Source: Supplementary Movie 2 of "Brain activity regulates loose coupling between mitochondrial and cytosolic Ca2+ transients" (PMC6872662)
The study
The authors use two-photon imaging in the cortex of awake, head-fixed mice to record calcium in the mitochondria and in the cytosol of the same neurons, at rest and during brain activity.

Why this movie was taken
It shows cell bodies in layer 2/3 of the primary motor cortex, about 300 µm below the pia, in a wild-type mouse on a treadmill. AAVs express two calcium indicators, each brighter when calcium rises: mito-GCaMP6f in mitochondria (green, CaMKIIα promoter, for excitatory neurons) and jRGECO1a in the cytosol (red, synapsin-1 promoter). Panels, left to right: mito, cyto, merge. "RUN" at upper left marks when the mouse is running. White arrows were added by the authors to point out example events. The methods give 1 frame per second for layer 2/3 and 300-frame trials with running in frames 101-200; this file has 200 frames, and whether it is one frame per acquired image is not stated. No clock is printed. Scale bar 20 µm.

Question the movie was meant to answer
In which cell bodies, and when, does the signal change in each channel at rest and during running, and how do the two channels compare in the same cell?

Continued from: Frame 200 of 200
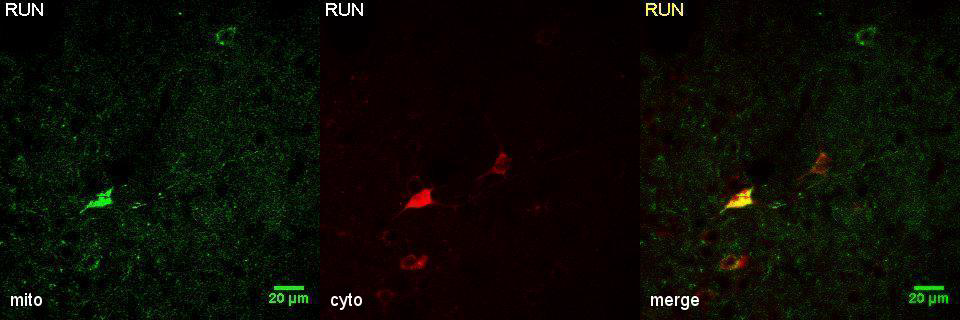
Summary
In these neurons, firing probably raises cytosolic calcium through voltage-gated channels. Mitochondria take up some of it, presumably through the uniporter, and release it slowly. At rest, the upper-edge cell fired similar bursts at frames 3-4, 35 and 65; its mitochondrial ring brightened clearly at the first and only slightly at the others. The third soma's burst near 30 lifted its mitochondrial signal from neuropil level to about twice that, and more than half of this gain remained at the end. The RUN label appears at 100. The pyramid-shaped neuron then fired strongly at 103, with further bursts at 127, 153-154 and about 181. Its mitochondria climbed in three steps, at 107-110, 131-133 and 157-160, each some four frames or more after the cytosol, to about twice the resting level; no step followed the fourth burst. The upper-edge cell's largest burst, at 174-175, was followed within about one frame by a strong mitochondrial rise. The third soma fired repeatedly during running with little added load. The ring-shaped neighbour became only slightly brighter in the cytosol, without mitochondrial change. Times are in frames, probably about one second each.

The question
The movie largely answers it. Both channels changed at rest and during running, but mitochondria followed cytosolic rises unequally. Clear coupling appears in the upper-edge cell (4, 175), the third soma (30) and the pyramid-shaped neuron (103, 127, 154). Little or no added mitochondrial signal followed the third soma's bursts at 7, 13, 86, 107, 116, 157, 176 and 195, or the upper-edge cell's at 35, 65, 99 and 116. Where coupled, the mitochondrial signal lasted tens of frames longer and lagged by one to several frames. Running brought the largest, most sustained response, but mainly in one cell. Small tissue and focus shifts during running and partly near-saturated signals limit comparison, and the file ends before running stops.

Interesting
First, similar cytosolic bursts loaded mitochondria strongly the first time and little afterwards, in both the third soma and the upper-edge cell. The upper-edge cell's large step at 175 came after its ring had dimmed for about 100 frames. Net uptake may shrink when the matrix is already loaded, though burst size or pattern could differ. I am fairly sure of the difference, not its cause. Evoking identical spike trains by optogenetics at different intervals, with and without uniporter knockdown, would test this.

Second, the pyramid-shaped neuron's mitochondria filled several frames after each of three bursts. Uptake might integrate calcium over seconds, supporting energy supply during sustained firing. In brain slices, pyramidal-cell mitochondria also respond little at low firing rates and recover over minutes (PMC9440007). Confidence in the steps is good, because frames with little displacement show them too. Faster volumetric imaging with a lower-affinity mitochondrial sensor and an NADH or ATP readout could check it.

Third, mitochondria along the far stretch of its dendrite grew brighter over the run, even in frames where the tissue was back near its resting position, and stayed bright from 188 to 193 while cytosolic calcium faded. Dendritic mitochondria may store calcium locally, perhaps shaping nearby synapses. Confidence is moderate, since a change in depth cannot be excluded. A calcium-insensitive mitochondrial marker and inhibition of sodium-calcium exchange would separate these.

